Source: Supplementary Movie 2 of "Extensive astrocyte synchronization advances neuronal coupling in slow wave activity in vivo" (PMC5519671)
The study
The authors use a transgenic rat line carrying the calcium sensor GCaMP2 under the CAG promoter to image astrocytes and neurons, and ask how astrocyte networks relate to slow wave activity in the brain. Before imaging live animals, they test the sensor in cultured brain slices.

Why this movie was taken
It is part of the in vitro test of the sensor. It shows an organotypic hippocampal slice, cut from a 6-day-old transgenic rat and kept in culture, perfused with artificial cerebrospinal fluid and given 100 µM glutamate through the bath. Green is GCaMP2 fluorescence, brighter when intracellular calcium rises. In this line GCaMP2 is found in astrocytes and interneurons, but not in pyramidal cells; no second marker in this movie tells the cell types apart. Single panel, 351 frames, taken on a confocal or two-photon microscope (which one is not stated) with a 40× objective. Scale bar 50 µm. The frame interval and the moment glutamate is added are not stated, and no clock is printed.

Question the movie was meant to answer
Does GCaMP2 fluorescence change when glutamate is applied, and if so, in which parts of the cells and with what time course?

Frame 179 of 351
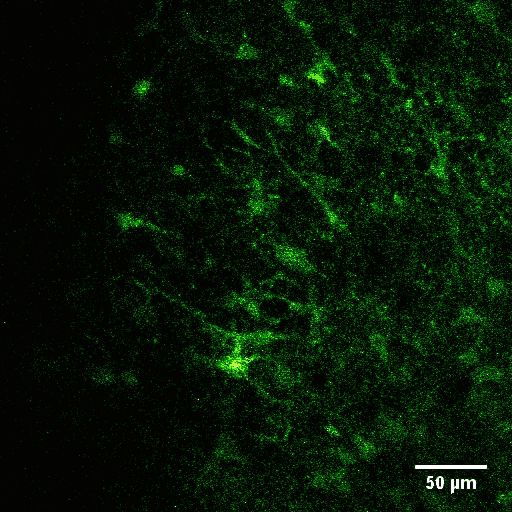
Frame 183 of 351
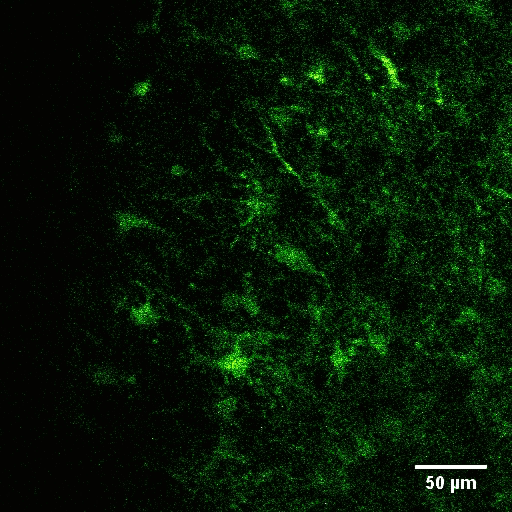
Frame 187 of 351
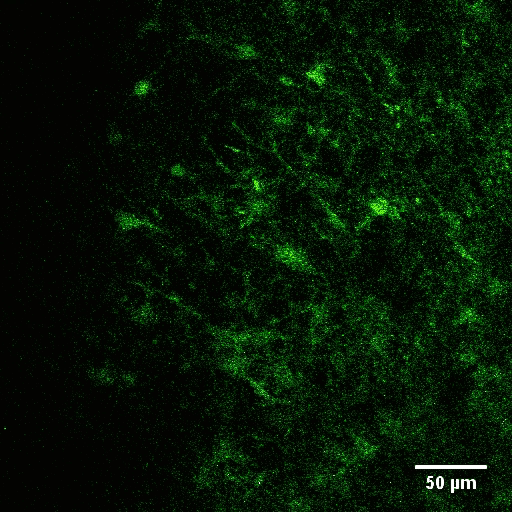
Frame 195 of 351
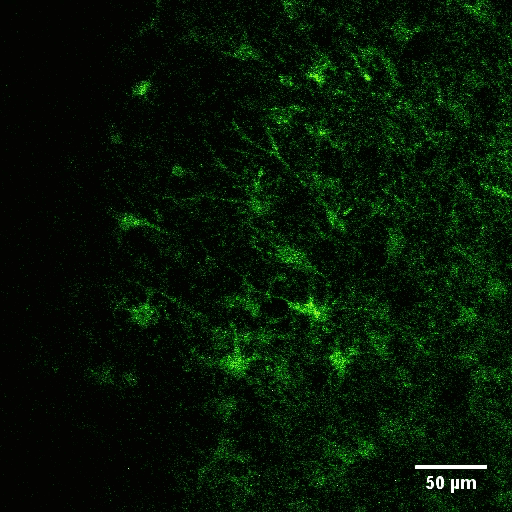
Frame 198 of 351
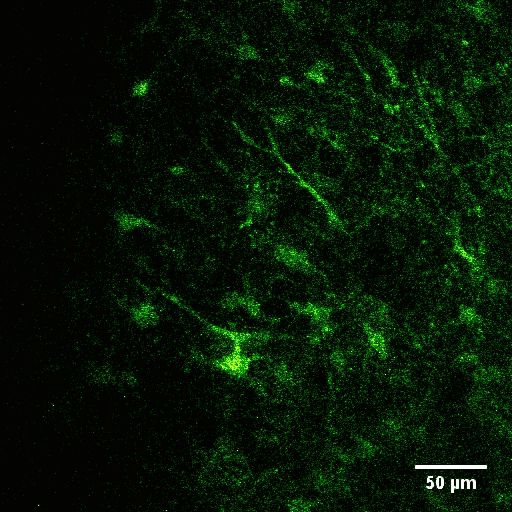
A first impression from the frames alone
One soma keeps a nearly constant beat while neighbours slow, then stops abruptly. The notes place peaks of this soma near 161, 174, 188, 201, 216, 230, 246, 261, 274 and 288, with intervals of about 13-16 frames and no clear lengthening. Over the same time the rounded soma lengthens to about 22 frames and then misses a beat. No strong event follows 288. A gradual loss of glutamate drive would be expected to slow this oscillator before stopping it. An abrupt end from a steady period suggests threshold loss or a sudden change in the bath. This distinction is inferred, but it limits simple desensitization or refilling explanations.

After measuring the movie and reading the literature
Brain slice cells largely fall silent together
During glutamate treatment one branched cell pulses steadily about every 14 frames and then stops, but most other pulsing cells in the view also fall quiet at about that time, so the stop is not special to that cell and probably reflects glutamate being washed away, which the movie cannot prove.

The test that would settle the cause, a record of when glutamate left the bath, is not available. What follows separates what is seen from what is inferred.

The first reader saw a branched cell pulse steadily in glutamate and then fall silent. The pulses are real: all ten listed beats, 161 to 288, are there within one frame. The interval is 14.1 plus or minus 1.0 frames with no trend (p=0.98), and nothing follows 288; a beat of a tenth to a fifth of the last one would have been seen.

Three things qualify that account. The steady beat begins only near 148; before that the cell was irregular. The last three beats are about half the raw height of the largest ones, a fall shared by the field along with a drop in baseline. And steadiness is not rare: the cell is second most regular of 37 spots, but only 6 of 37 lengthen significantly.

The main result is that this cell did not fall silent alone. After merging spots that beat together, 45 remain. Of these, 40 fire in frames 250-299 and 10 in 300-349; events fall from 128 in 240-289 to 14 in 300-349. In 36 of 45 the last beat before 300 lies in 280-299; 26 end there for good, the target among them. The exceptions matter: 9 had stopped before 280 and 10 fired again after 300. It is a near-common quieting, not a single instant. A test of where each cell was in its cycle fits independent clocks cut at 292-294, but fits poorly at 290 and 296 and also fails at two control times, so I give it little weight.

The likeliest cause is glutamate washing out. The paper's plot from another slice shows a finite application, although several cells there fire after it. The ATP movie shows no such quieting in 7 late-firing spots, but is a different drug.

So the reader is half right. Exhaustion of this one cell does not explain the stop; a change across the field does. But a step is not distinguished from a slow wash, since a 14-frame beat samples the end of a wash only once or twice, and nothing shows a threshold in this cell.

The pieces are known. Intervals that lengthen early and then level off are modelled as store depletion (PMC10754692); mixed regularity is described (PMC5646906); so is prompt return to baseline when mGluR5 is blocked (PMC10886878). What is left is a per-cell record from one slice. No marker identifies the cells in this movie.

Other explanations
(a) Threshold loss private to this soma: for, steady interval then nothing; against, 36 of 45 spots have their last pre-300 beat in 280-299 and only 10 of 45 fire after 300. About 5%.
(b) Desensitization or store depletion ending each cell separately: for, median interval rises from 8 (90-120) to 13 (150-180) frames, and 9 of 45 spots stop before 280; against, the median then stays at 13-14, the last interval is unchanged (median ratio 1.00, 35 spots; longer than 1.2x in 8 of 35), last-beat dF/F is not reduced (ratio 0.97; under half in 3 of 36), and separate exhaustion would not cluster. About 10%.
(c) Focus change or dimming hiding beats: for, field mean falls 22%, sharpness slightly; against, drift under 1 px and beats of 10-20% of the last would still be seen in the target. About 5%.
(d) Slow washout crossing a threshold: a variant of the best explanation; for, baseline and amplitude fall from about 250. The movie cannot tell it from a step, so the reader's 'sudden' change is not established.
The reader's premise, that falling drive must slow a cell before stopping it, is untested: a cell with a 14-frame period samples the end of a wash once or twice.

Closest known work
PMC10886878 (opened), the nearest opened: cultured astrocytes; the mGluR agonist DHPG gives repeated oscillations and calcium shortly returns to basal after the mGluR5 antagonist MTEP. Same: beats while the receptor is driven, prompt end when drive is removed. Differs: culture, antagonist not wash, no per-cell intervals in the passages read.
PMC10754692 (opened): under constant stimulation, spike intervals lengthen to a stationary value, modelled by store depletion (HEK cells). Same: median interval 8 rising to 13-14. Differs: cell type; no removal in passages read.
PMC5646906 (opened): HEK cells under constant carbachol range from irregular to almost regular. Same: mixed regularity. Differs: cell, agonist.
PMC2917103 (opened): spontaneous astrocyte spiking, irregular to near-periodic. Differs: no agonist.
PMC4522653 (opened by keyword): the rat line; oscillations in heart cells, no passage found on glutamate.
Zur Nieden and Deitmer 2006 (mGluRs and calcium oscillations, rat hippocampal astrocytes in situ): seen only as a reference title, not read; probably the nearest experiment.
Left as new: only the per-cell interval record and its near-common end in this one slice.

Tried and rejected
First ROI misplaced because the contact sheet has a title strip; corrected before use.
Single-cell stop: rejected.
My own earlier wording that nearly every cell stops and almost all start at 91-100: too strong. First events fall in 88-100 in 27 of 45 merged spots and 101-120 in 16 of 45; 10 of 45 fire after 300.
Hidden small beats after 288: rejected down to 10-20% of the last beat.
Unique steadiness: rejected; 8 of 37 spots have CV up to 0.13 and 31 of 37 show no significant lengthening, though short series have low power.
Phase test: also significant at two pseudo-cutoffs, so only weakly supportive.
One further search was refused at the limit.

